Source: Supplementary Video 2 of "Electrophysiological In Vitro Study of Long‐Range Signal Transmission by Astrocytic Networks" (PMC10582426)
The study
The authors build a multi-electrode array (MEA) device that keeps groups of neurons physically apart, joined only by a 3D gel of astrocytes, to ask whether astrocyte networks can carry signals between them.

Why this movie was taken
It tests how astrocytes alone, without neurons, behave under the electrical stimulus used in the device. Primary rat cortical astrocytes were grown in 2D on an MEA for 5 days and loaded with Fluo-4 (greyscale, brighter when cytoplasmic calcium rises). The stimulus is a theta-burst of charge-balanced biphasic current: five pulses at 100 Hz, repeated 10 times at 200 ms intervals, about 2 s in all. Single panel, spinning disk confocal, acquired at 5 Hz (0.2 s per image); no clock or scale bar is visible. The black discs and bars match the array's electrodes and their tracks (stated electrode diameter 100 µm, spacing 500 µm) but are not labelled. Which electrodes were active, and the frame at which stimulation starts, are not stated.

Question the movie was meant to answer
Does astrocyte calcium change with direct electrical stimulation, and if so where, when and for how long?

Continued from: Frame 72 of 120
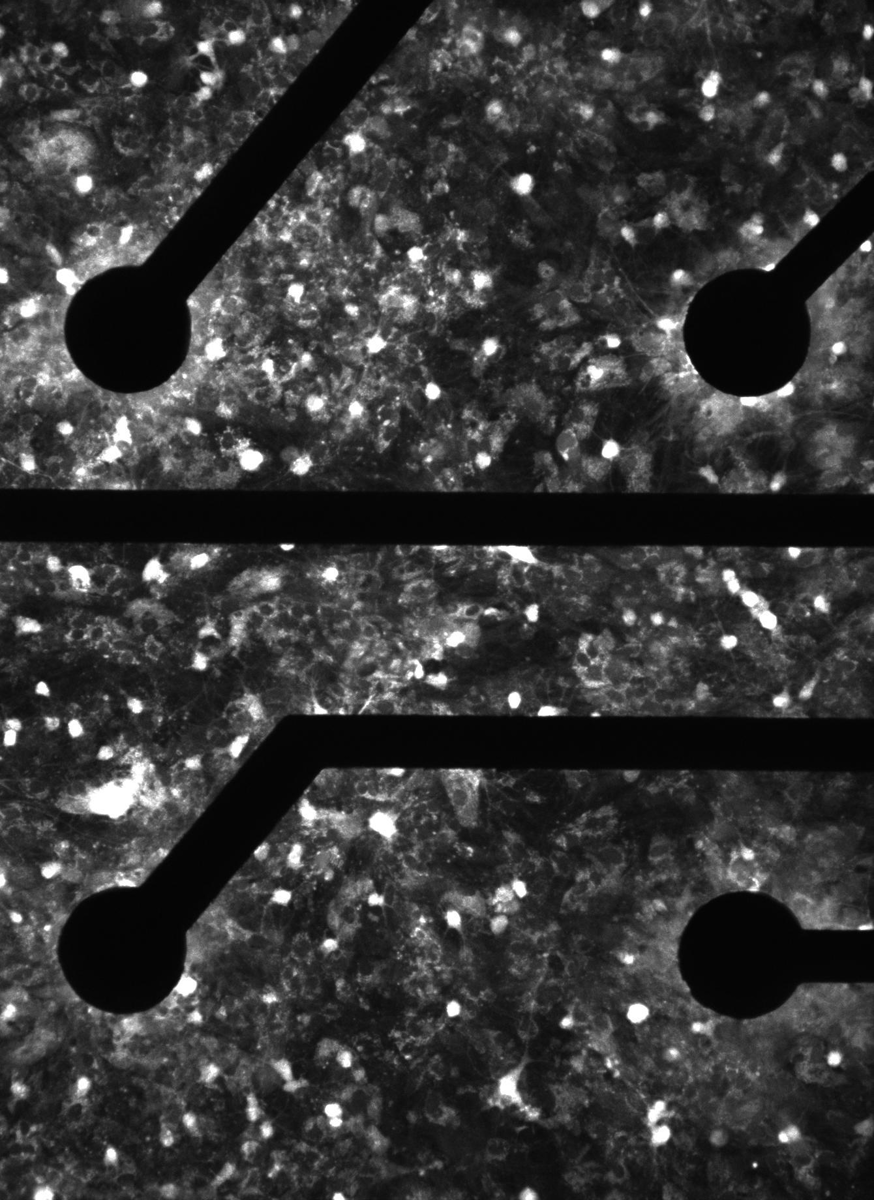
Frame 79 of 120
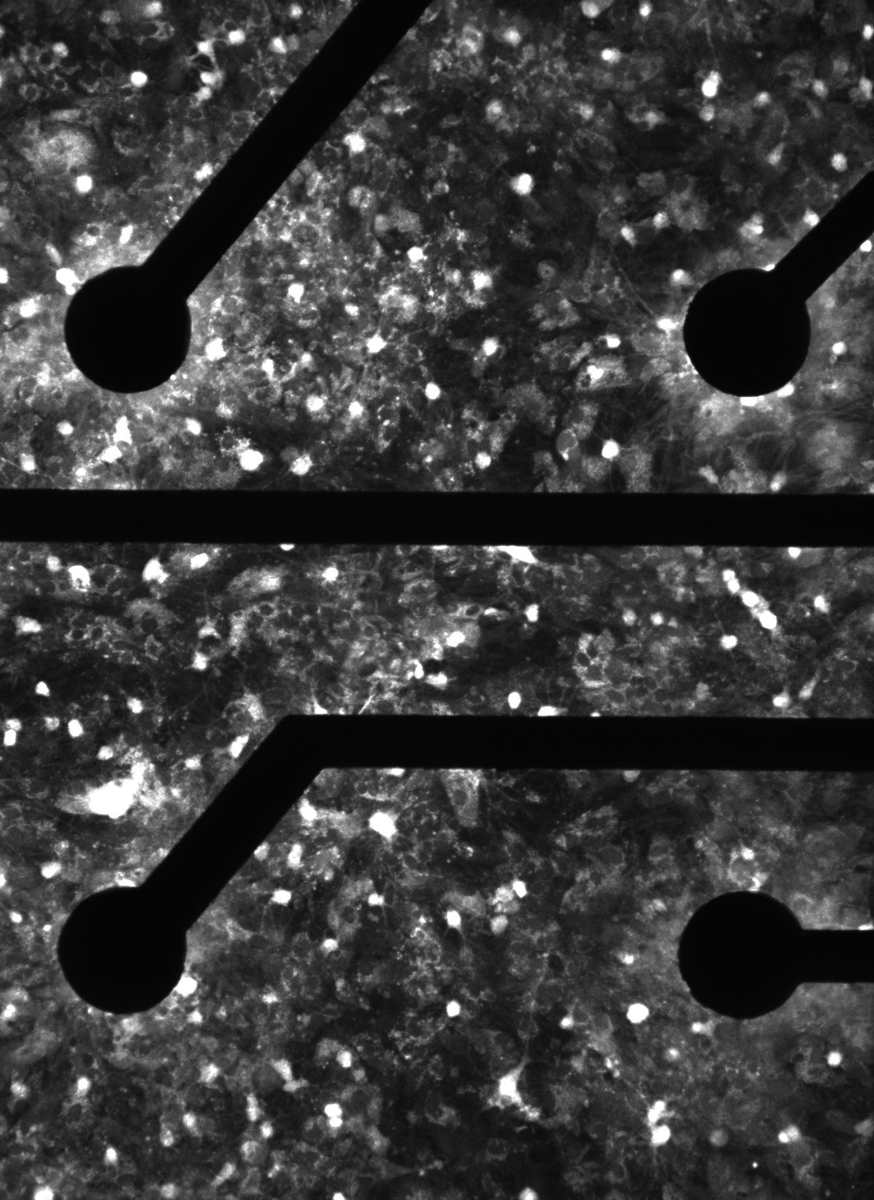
A calcium wave now spreads outward from every electrode through the astrocyte sheet. Near the rims the rise levels off between about 14.8 and 15.4 s, yet a ring of newly brightening cells keeps moving out, most distinctly around the two lower discs, where the ring gains signal while the cells behind it hold or begin to fade. By 15.6 s the front lies about 165–190 µm beyond the rims, and the share of the visible sheet more than 5% above baseline has grown from roughly a quarter to nearly 60%. Fluo-4 rises in the strip between the two right-hand discs, and cells far below the lower-left disc flare. The zone midway between the upper discs is still quiet.

The front averages about 65 µm/s here and slows with distance, from nearly 100 µm/s at first to about 50 µm/s. Amplitude falls from 70–90% at the rims to a few per cent at the front, so each cell does not regenerate the full signal. That fits IP3 or calcium passing through gap junctions, or released ATP, but it is fast for these routes alone. Progressive recruitment by repeated pulses in a weakening field could have added speed, since the front travelled this far within the expected 2 s of stimulation.

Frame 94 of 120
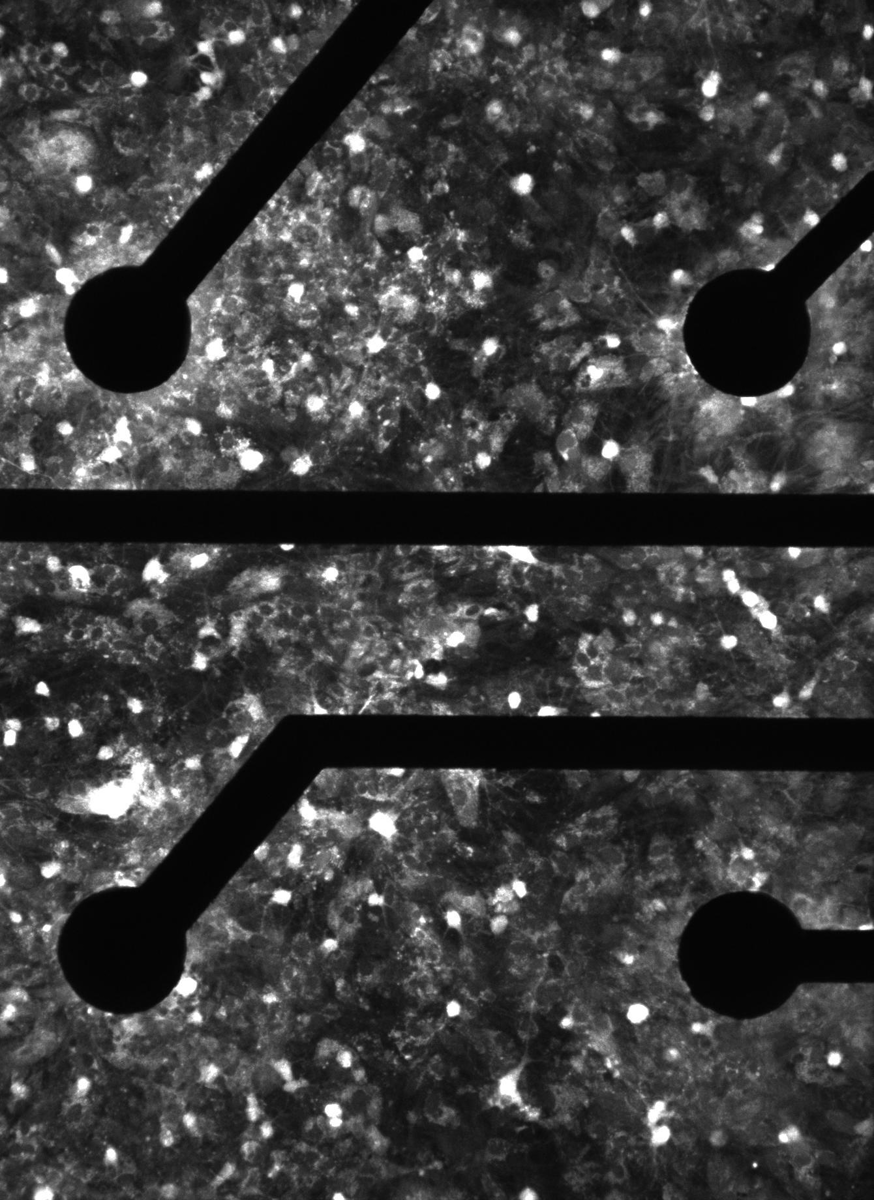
The astrocytes nearest the electrodes are clearing calcium while those farther out are still gaining it, so the response is moving outward and not simply subsiding. Between 15.6 and 18.6 s cells at the rims fall from about 70–90% to 60–75% above baseline at all four discs. Cells 65–90 µm beyond the rims keep rising through most of this time, and more distant ones gain a few per cent. The fronts from the two lower discs reach the ground between them at about 16 s. There the cell that fired spontaneously at the start flares again, by nearly 40% near 16.8 s. By 18.6 s about 84% of the visible sheet is more than 5% above baseline.

If the burst began at the visible onset, it should have ended near 15.6 s, yet recruitment continues afterwards. That argues against a purely direct response to the field and favours a signal carried by the cells, such as IP3 through gap junctions or diffusing ATP. The flare shows that a ready cell can still answer strongly far from any electrode. Near the discs, pumps, sodium–calcium exchange and store uptake probably now exceed entry and release, and gradual recovery argues against lasting rupture in most cells. The strip between the two tracks, midway across, barely changes, so the rise is not a field-wide brightness drift.

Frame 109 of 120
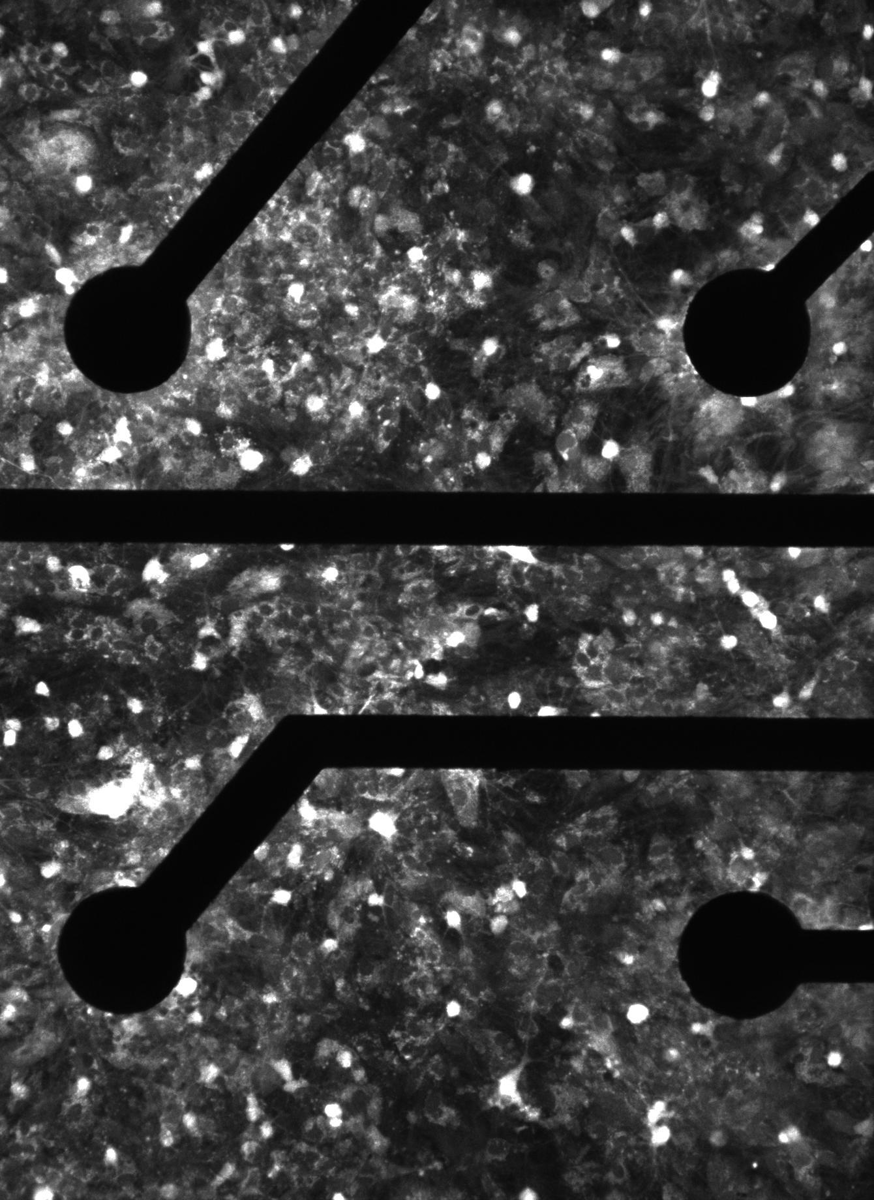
Astrocytes close to the electrodes keep clearing calcium between 18.6 and 21.6 s, but the outer sheet continues to gain it. Cells at the rims fall by about another 10 percentage points at all four discs, the lower-left included, to roughly 50–65% above baseline. Over the same 3 s, cells 120–180 µm beyond the rims mostly rise further, and those midway between the two upper discs climb from about 4% to 10%. The calcium rise is therefore flattening across the sheet, with no sharp front now visible.

The peak comes later the farther a cell lies from its electrode: about 1.5 s after onset at the rims, several seconds after it some 80 µm out, and still not reached farther away. Such slow filling, long after the expected end of the burst, fits messenger passing gradually between cells or ATP spreading outside them. In other cultures the distal part of astrocyte waves depends on extracellular ATP and the proximal part on gap junctions (PMC5640625), but this movie cannot assign either. The nearly constant strip between the tracks argues against drift. Many compact bodies look unchanged, partly because saturation hides any change in them.

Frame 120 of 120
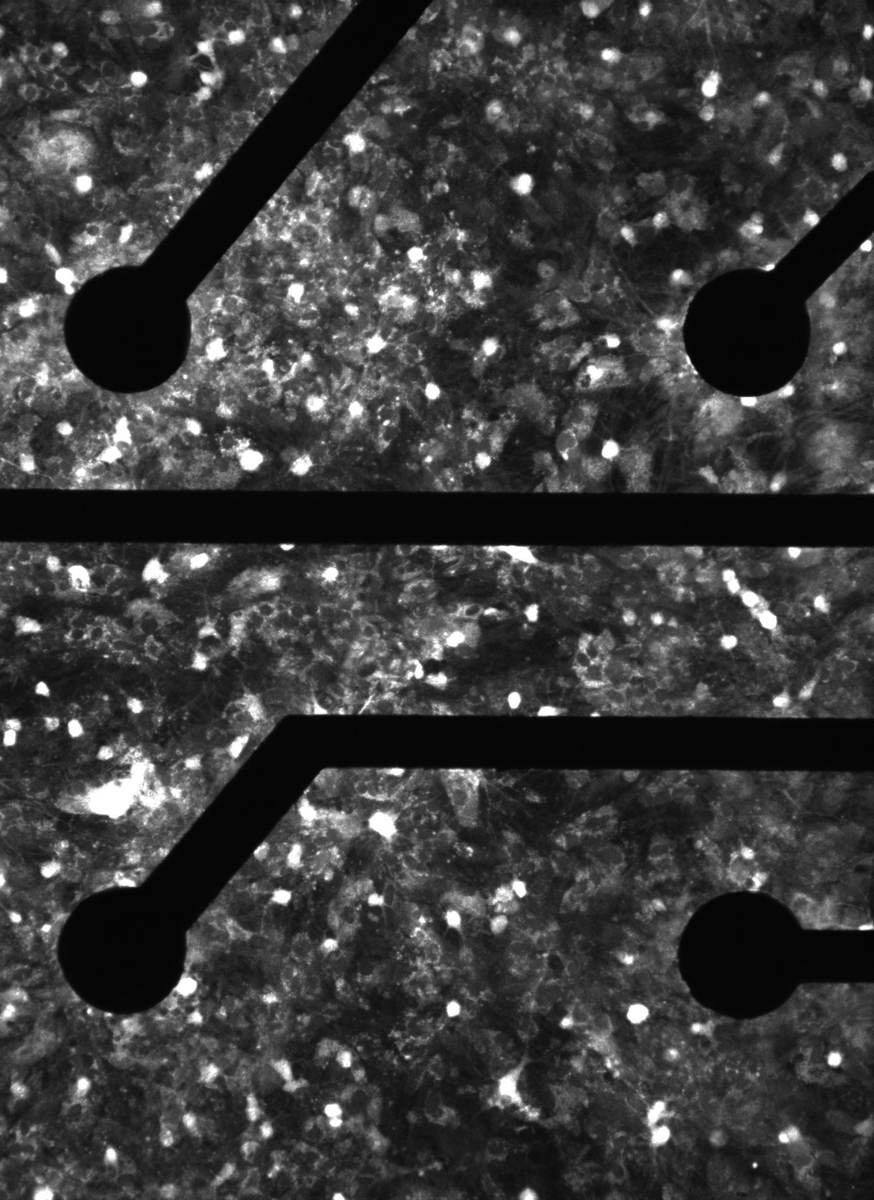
Calcium remains raised across most of the astrocyte sheet about 10 s after the response began, so recovery is under way but far from complete. Between 21.6 and 23.8 s cells at the electrode rims fall a few points more, to about 40–57% above baseline, which is still roughly 60–70% of their peak. Cells midway between the electrodes edge upward, to about 11% in both the upper and lower halves. By the end some 90% of the visible sheet is more than 5% above its resting level. No second wave starts from the electrodes.

The slow fall near the discs suggests that clearance is partly offset by continued entry through store-operated channels, continuing ER release, or pumps loaded by a large calcium rise. A persistent proximal rise is also known from other astrocyte waves, where it outlasts the transient distal one (PMC5640625). The movie's answer is a calcium rise that starts at all four electrodes together, travels out through the sheet within a few seconds, and outlasts the recording. It cannot separate membrane entry from ER release, or gap junctions from ATP, which would need calcium-free medium, store depletion and blockers of each route.

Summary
Cortical astrocytes do not normally fire action potentials, so calcium reports their excitation; it can enter across the membrane or leave the ER, and pumps and exchangers then clear it. Until 13.4 s the sheet stayed mostly at resting calcium, apart from small, solitary spontaneous transients at two sites away from the electrodes. At 13.6 s astrocytes bordering all four electrodes raised Fluo-4 signal in the same image. Cells at the rims peaked about 70–90% above baseline near 15 s, with broadly similar strength at every disc. From each disc the rise then spread outward, first at nearly 100 µm/s and later about 50 µm/s, weakening with distance. By 15.6 s it had passed 165 µm beyond the rims, and by about 16 s the lower fronts had met between the discs. Calcium near the electrodes then fell while outer cells kept gaining it. By 23.8 s rim cells still held roughly 60–70% of their peak, and about 90% of the visible sheet was more than 5% above rest.

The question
Yes: astrocyte calcium rises around the electrodes without added neurons, and the rise travels through the sheet. Frames 68 and 69 bracket the onset (13.4–13.6 s), frames 70–84 show the spread, and frames 79–120 show decline near the discs with continued gain farther out. How long it lasts is answered only as a minimum: it outlasts the 10 s that were recorded afterwards. The onset cannot be timed against the pulses because stimulus start is unmarked. Linking the rise to the burst is therefore an inference, though a strong one given simultaneous onset at four discs, which also suggests that all four were active. The movie does not separate membrane entry from ER release, or gap junctions from ATP.

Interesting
The early front is several times faster than the 9–23 µm/s of mechanically triggered astrocyte waves in culture (PMC5640625). Repeated pulses may have recruited cells in successively weaker field, with relay between cells taking over later. Confidence is high in the outward spread, moderate in the speed (which assumes the stated 5 Hz), low in the cause. Compare one electrode with four, and a single pulse group with ten, with and without gap-junction blockers, apyrase or P2 antagonists.

Cells midway between the upper electrodes gain calcium slowly to the end, about 8 s after the expected end of the burst, while rim cells recover. This could be slow diffusion of a messenger or entry following store release. Confidence is high in the rise, low in the cause. Record for minutes, and test calcium-free medium and store depletion.

The compact, bright bodies respond little: even the unsaturated ones near the rims rise only about 24%, against 70–90% for the sheet around them. They could be rounded or damaged astrocytes, another cell type, or cells whose dye is already near saturation. A compact spot at the lower rim of the upper-right disc, dim in frame 1, doubles and stays bright, but its clipped signal makes its persistence hard to judge. Test with propidium iodide, cell-type markers and lower gain.

